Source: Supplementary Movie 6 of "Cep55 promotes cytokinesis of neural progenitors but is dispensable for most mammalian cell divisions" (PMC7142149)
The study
In cultured human cell lines, Cep55 is known to bring the ESCRT membrane-cutting machinery to the midbody, in the thin bridge joining two daughter cells. The authors make mice and primary mouse cells without Cep55 and test what this does to cell division, using fixed samples and live imaging.

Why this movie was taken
The surface a cell is attached to can influence the last step of division, so knockout cells were also filmed on a different coating. These are primary tail tip fibroblasts from Cep55-/- mice, cultured on poly-l-lysine. It is a single-panel phase contrast movie in grey, with no fluorescent marker. Arrows added by the authors mark cells to follow. The printed clock runs from 0 to 595 min; the frame interval is not stated. Scale bar 20 µm. The companion movies of wild-type and knockout fibroblasts without this coating are separate files.

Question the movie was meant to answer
How do fibroblasts lacking Cep55 behave on poly-l-lysine, and what becomes of any cell that enters division?

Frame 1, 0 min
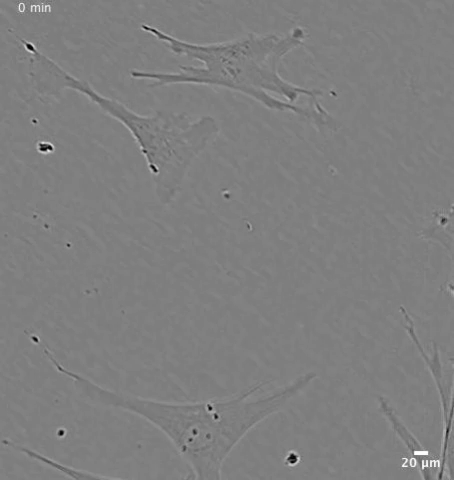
These primary tail tip fibroblasts lack Cep55, and at the start of the movie every cell in view appears to be in interphase, flat and well adhered, with none rounded for mitosis. One fibroblast is polarised as if to migrate, with a thin, broad lamella at one end and a long, narrow tail at the other. Others are anchored by several drawn-out processes whose edges curve inward between attachment points, as expected of a cell pulling on its adhesions with actomyosin. In the large fibroblast near the bottom, a faint oval nucleus with dark nucleoli is probably visible, so its chromosomes are not condensed.

Normally a fibroblast entering division rounds up, segregates its chromosomes and furrows, leaving daughters joined by a bridge with the midbody at its centre. In human cell lines, Cep55 there recruits ESCRT proteins, whose filaments cut the bridge. Respreading daughters also pull on it, so adhesion can affect this step. Poly-l-lysine holds cells largely by charge, rather than as a specific integrin ligand, although serum or secreted matrix may add such ligands.

The test is whether a dividing cell separates, stays bridged or regresses into one binucleate cell. Phase contrast can show the bridge and cell shape, but not ESCRT recruitment.

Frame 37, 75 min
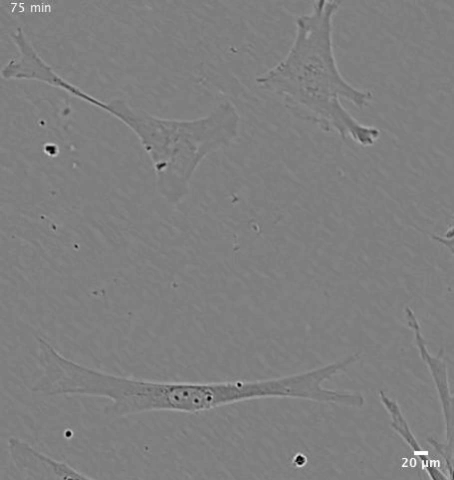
The Cep55-/- fibroblasts are remodelling their adhesions and migrating, and none has entered mitosis. The large lower fibroblast lets go of its third process within about 25 min and becomes a two-ended spindle. Its body darkens as it narrows, consistent with cytoplasm piling up into a thicker cell, then pales as it flattens again. Such quick recoil probably means actomyosin tension outlasted the adhesion, while the broad, forked ends still hold and spread. One smooth oval nucleus with about three dark nucleoli is now clear, confirming interphase.

The upper multipolar fibroblast withdraws its two long rear processes one after the other and shifts away from them as its body spreads, so these cells can release poly-l-lysine-coated substrate as well as grip it.

The polarised fibroblast's narrow "tail" was not simply a trailing rear: its tip has fanned into a second lamella while the stalk thinned, so the two ends are probably pulling against each other.

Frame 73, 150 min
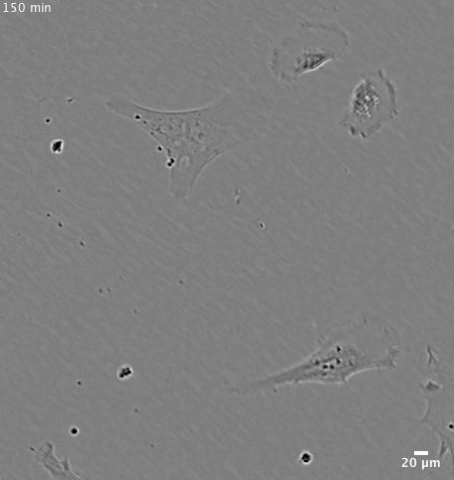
The arrowed upper fibroblast divides, and its daughters appear to separate without Cep55. By 85 min it has rounded on retraction fibres, so its earlier process withdrawal may have been partly premitotic. A waist at 100 min marks furrowing, and two lobes are distinct by 105 min. The daughters then respread quickly, still joined by a tapering neck at 140 min. By 145 min no link is visible, 40-45 min after the waist appeared, and each has a lamella facing away from its sister, so traction probably helped pull them apart.

ESCRT could have been recruited by another route, or the bridge could have torn, as happens without ESCRT in human fibroblasts that pull hard enough on their matrix (PMC5823655). Phase contrast cannot distinguish these, and a very thin bridge could escape detection. Regression into one binucleate cell has not occurred.

The lower fibroblast's overstretched process breaks between 130 and 135 min. The cell recoils into a short, polarised shape, and the fragment left behind contracts into a small dark body by 145 min. The polarised fibroblast also withdraws its second lamella while spreading at its opposite end.

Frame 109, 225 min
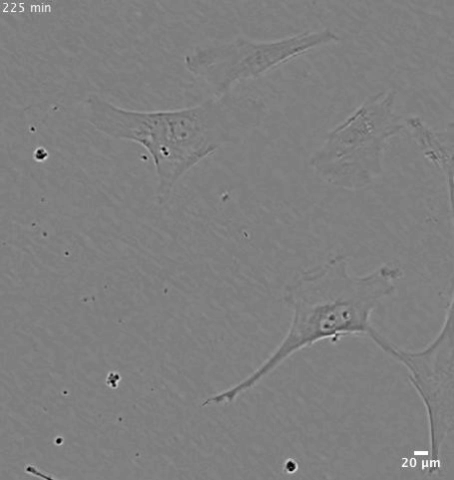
The two Cep55-/- daughters now behave as independent interphase-like fibroblasts, which strengthens the case for real separation. Both pale as they flatten between 160 and 200 min. The upper daughter then stretches into a spindle whose broad end reaches the undivided neighbour, the fibroblast that looked polarised at the start, while its sister spreads a broad lamella the other way. The gap between the daughters widens, with no visible tether and no recoil toward each other, as a load-bearing bridge would be expected to cause. Regression is now unlikely for this division, though the cutting mechanism remains unseen.

The lower fibroblast rebuilds its polarity after its recoil. It spreads a new lamella and tries a short side process at 160-185 min, which it withdraws by 200 min. Around 185-200 min it meets the neighbour at its right, and the pair stay joined by a thin strand. This is contact between separate cells, perhaps through cadherin junctions, not a cytokinetic bridge. The smoothly curved edge running from its long tail to that contact suggests actomyosin tension is now borne partly by the neighbour.

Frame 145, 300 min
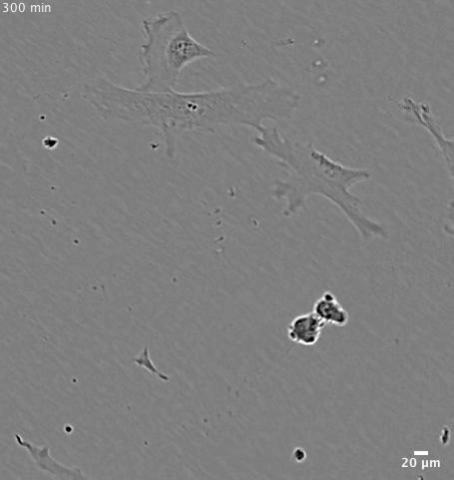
The lower Cep55-/- fibroblast now enters mitosis and divides into two lobes, the movie's second division. It loses contact with its right neighbour by 230 min and still has a nucleus with clear nucleoli at 260 min. By 275 min it has drawn into a thick, bright-edged spindle, and at 285-290 min it is round on retraction fibres. Such rapid rounding probably reflects adhesion disassembly with rising cortical tension. It lengthens at 295 min, as expected of anaphase, and by 300 min a furrow separates two similar-sized, blebbing lobes, with short strands between them. Blebbing is common in late mitosis, as contractile cortex squeezes cytoplasm outward. Apoptosis can look similar, so respreading will be the test. Furrowing works without Cep55, but abscission is still open.

The fragment torn off earlier respreads into a tiny star shape between 270 and 275 min, so it was probably a living cytoplast.

The first daughters remain independent. The upper one retracts its long process between 295 and 300 min, while its sister extends to touch the formerly polarised fibroblast, which is now widely spread.

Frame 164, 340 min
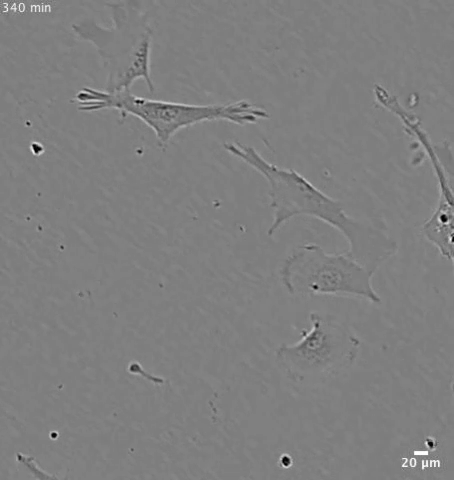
The second Cep55-/- division also ends in two separate cells, and quick respreading rules out apoptosis. The upper daughter elongates by 305 min and is flat by 310 min while its sister still blebs; the sister follows by 320 min. They stay joined by a neck that thins into a strand with a dark thickening by 325 min. By 330 min the strand has parted on the upper daughter's side, and the thickening remains on a short stub of the lower daughter, still visible at 340 min. That thickening may be the midbody; the dense body the upper daughter has kept at the former junction since 310 min could instead be a bleb or a trapped particle. Separation within about 30 min of the visible furrow is fast, since adherent human fibroblasts are reported to need 2-3 h (PMC5823655). Traction from the spreading daughters may therefore have torn the bridge, though a cut on one side would look the same here. Both daughters' nuclei are visible again, one in each cell.

The wide fibroblast near the top contracts abruptly at 335-340 min, its broad ends collapsing into finger-like strands still anchored to the substrate. It may be preparing to round, but its nucleus is still visible.

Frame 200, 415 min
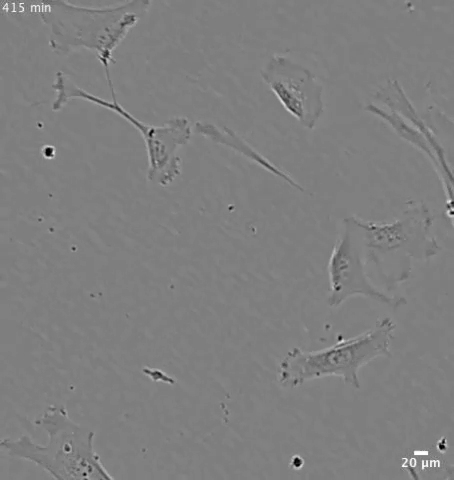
The wide upper Cep55-/- fibroblast divides, the third division, and again its daughters end up apart. Its contraction was indeed premitotic: by 350 min it is a thick, bright-edged spindle, never fully round because long processes still anchor it. By 355 min a furrow separates two similar-sized lobes, and at 360-365 min they share a narrowing neck while the right one spreads a lamella that pulls away. The neck is gone by 370 min, and by 375 min the left daughter has compacted, as if tension was released. Separation only 10-15 min after the lobes appear makes traction-driven rupture likely: in HeLa cells bridge tension inhibits ESCRT-III assembly (PMC9730121), though rapid cutting cannot be excluded here. Both daughters have flattened by 415 min, but their nuclei are not yet clear. The left one inherits the old anchored process and its contact with the cell above.

The long fibroblast at centre, a daughter of the first division, overstretches its rear, which breaks off between 410 and 415 min as a spindle-shaped fragment, probably another cytoplast. Interphase tension can thus sever thin cytoplasm too. The second division's daughters stay separate and well spread.

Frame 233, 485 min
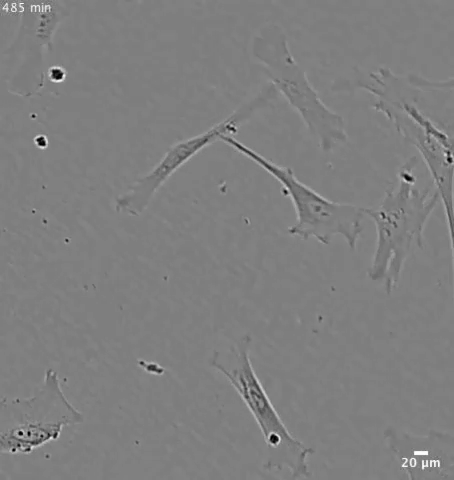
No cell enters mitosis in this interval, and the Cep55-/- daughters of the third division still behave as two cells. The right one elongates into a flat, two-ended fibroblast by 450 min. The left one loses its long anchored process by 435 min, and the severed piece contracts into a round body by 450 min, another interphase break under tension. By 480 min this daughter has spread a new process that reaches its sister; because they were clearly apart before, this is renewed contact, not a lingering bridge.

The spindle-shaped fragment keeps reshaping and first touches the left daughter. A different fibroblast from the one that shed it, the second division's upper daughter with its dense body, then elongates and contacts the fragment's other end by 435-445 min; the shedding cell stays at its right. By 465 min the second-division daughter has released that right neighbour and recoiled to where the fragment lay, which is no longer distinct. Fusion, engulfment or simple overlap could explain this. Its brief compaction is not mitotic: a nucleus is visible at 460 min, and the cell has respread undivided by 485 min.

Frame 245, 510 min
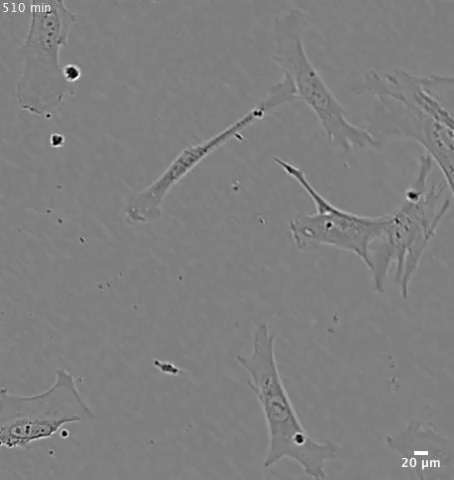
No Cep55-/- fibroblast enters mitosis here; the cells are trading old contacts for new ones. The central fibroblast, from the second division, keeps its long process attached to the spindle-shaped neighbour until 500 min, then lets go by 505 min and recoils by about 70 µm, after which its thickened tip barely moves. A speck left beside the neighbour suggests that the tip may have torn, although a retraction fibre too thin to see could still link the two.

The same fibroblast meanwhile broadens its contact with the cell at its right, a daughter of the first division. Their lamellae enclose a round gap at 500 min and close it by 510 min, probably by spreading over or against each other, with a smooth, taut edge now running across both. They come from different mothers and were separate beforehand, so this is contact rather than failed cytokinesis; phase contrast cannot exclude fusion.

The spindle-shaped cell, the left third-division daughter still carrying its mother's paired surface particles, keeps its renewed contact with its sister. The lower fibroblast flattens, revealing an interphase nucleus.

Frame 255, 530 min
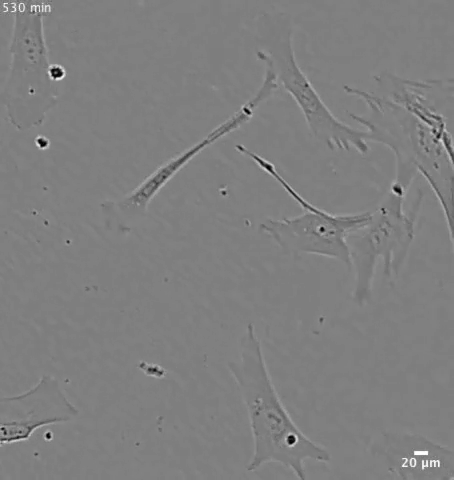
No Cep55-/- fibroblast enters mitosis here. The cells migrate and rebuild contacts. The central fibroblast re-extends its recoiled process: between 515 and 520 min a thin strand reaches toward the speck beside the spindle-shaped cell, and by 530 min the speck has been drawn back toward its owner. The speck therefore either rejoined the process or was never fully severed, held by a retraction fibre too thin to see.

A boundary between the central fibroblast and its right neighbour is clear again by 520-525 min, which favours overlapping lamellae over fusion. That neighbour also links to the large fibroblast beyond it, whose ruffling lamella reaches the right third-division daughter.

The spindle-shaped daughter moves its cell body away from its sister, toward its opposite lamella, while the end touching her narrows. Such independent movement again fits two separate cells, with no sign of regression.

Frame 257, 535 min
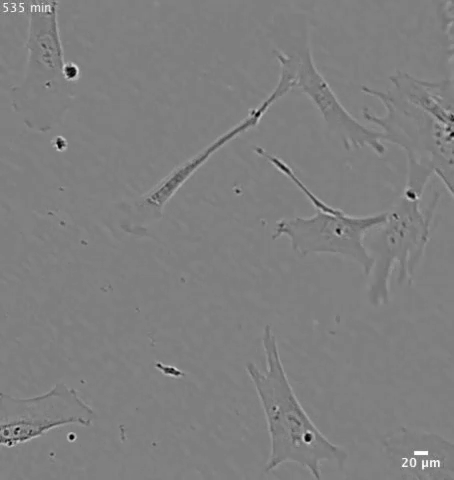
No Cep55-/- fibroblast enters mitosis, and the cells mainly redistribute traction through existing contacts.

The spindle-shaped cell, the left third-division daughter, narrows the flattened part of the process toward its sister into a taut strand. Relative to fixed debris, the dense particle pair on this process shifts about 6 µm toward the cell's own body. The far end still touches her and the opposite lamella holds, so actomyosin is probably drawing cytoplasm out of a process that remains anchored at both ends. The thinning resembles a bridge under tension, but these cells had already been apart.

The lower fibroblast withdraws the thin sheet between its two upper points, leaving a curved, tensed edge. The central fibroblast's long process keeps its length almost unchanged, and its boundary with its right neighbour remains clear, again favouring contact over fusion. The cytoplast torn off before the second division stays a narrow sliver about 40 µm long and does not change shape here. It therefore shows no activity in this interval, and whether it is still alive is unclear.

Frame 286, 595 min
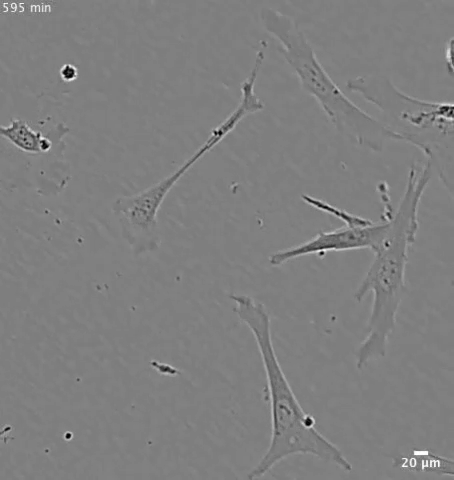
The third-division Cep55-/- daughters part again: the spindle-shaped cell's tapering end still touches its sister at 570-575 min, then loses her, leaving a visible gap from 580 min. This supports renewed contact, not a persistent bridge.

The central fibroblast's long process comes away at its base. A hole opens there from about 545 min, beside a distinct end lying along the cell; by 570 min a small branched body lies beside the cell, then straightens into a rod touching it. The base may have torn, but the separate outline fits better with the earlier spindle-shaped fragment having stayed attached as a distinct piece, which weakens fusion or engulfment. The cell itself contracts abruptly by 580 min, probably as adhesions at its broad end fail, then smooths into a narrow wedge still joined to its neighbour. It has not rounded, so entry into mitosis is unproven.

The lower fibroblast withdraws the shorter of its two upper points, leaving one tapering process, its interphase nucleus clear.

All three divisions followed here ended in separation, with no visible regression. Cep55 was therefore not essential for these cells to separate, but cutting and tearing remain indistinguishable.

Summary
Fibroblasts keep contractile actomyosin in balance with adhesion, release much of that adhesion to divide, then respread and pull apart. At 0 min these Cep55-/- fibroblasts were flat interphase cells, and by 75 min they were migrating and withdrawing processes. Three then divided. The first rounded by 85 min, furrowed at 100 min, and its daughters showed no link by 145 min. The second was round at 285-290 min, had two blebbing lobes at 300 min, and lost its connecting strand by 330 min. The third thickened by 350 min without fully rounding, had two lobes at 355 min, and lost its neck by 370 min. Daughters flattened and behaved independently for as long as they could be followed; one first-division daughter was still separate at 595 min. Between divisions, interphase cells overstretched and broke processes at 130-135, 410-415 and 430-435 min. From 450 to 595 min cells mainly exchanged contacts. The third-division daughters, already separate, touched again by 480 min and parted by 580 min.

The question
On poly-l-lysine, Cep55-/- fibroblasts adhere, spread, migrate and divide. All three divisions followed ended in two separate daughters, with no visible regression or persistent bridge, so Cep55 was not essential for separation here. The best evidence is at 100-145, 300-330 and 355-370 min, with the independent movement of the first pair by 225 min as support. Phase contrast cannot show whether ESCRT cut the bridges or traction tore them, and very thin bridges could be missed. Three divisions cannot give a failure rate. In the companion movies without the coating, one wild-type and one knockout cell each showed two lobes at 20 min, a bridge at 60 min and none at 70 min, so separation here was no slower, but single cells cannot show what the coating changes. The coating did not abolish traction: human fibroblasts replated on poly-l-lysine after suspension neither spread nor divided (PMC5823655), whereas these spread and pulled, perhaps on serum or secreted matrix.

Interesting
First, interphase processes break, and the piece left at 130-135 min respread by 275 min before settling into a narrow sliver, with little change after about 500 min. It was probably a living cytoplast at first, so traction alone may part thin cytoplasm. I am fairly confident of the breakage, less so of the fragment's state. Membrane, DNA and viability dyes, with myosin inhibition, would test this.

Second, the connection disappeared about 40-45 min after the waist in the first division, 25-30 min after the visible furrow in the second and 10-15 min after two lobes in the third. Rupture by respreading daughters is plausible, because fibroblast bridges can tear without ESCRT (PMC5823655) and bridge tension inhibits ESCRT-III assembly in HeLa cells (PMC9730121), but it is unproven. Membrane and ALIX or CHMP4B reporters, laser-cut bridges and confining micropatterns could separate tearing from cutting.

Third, the third mother divided without fully rounding, and its left daughter inherited an anchored process. Its separation was also the fastest. Residual adhesion may pass polarity to one daughter and help separation. The inheritance is fairly clear; its function is a guess from one cell. Adhesion and spindle reporters, compared across coatings and genotypes, would test it.

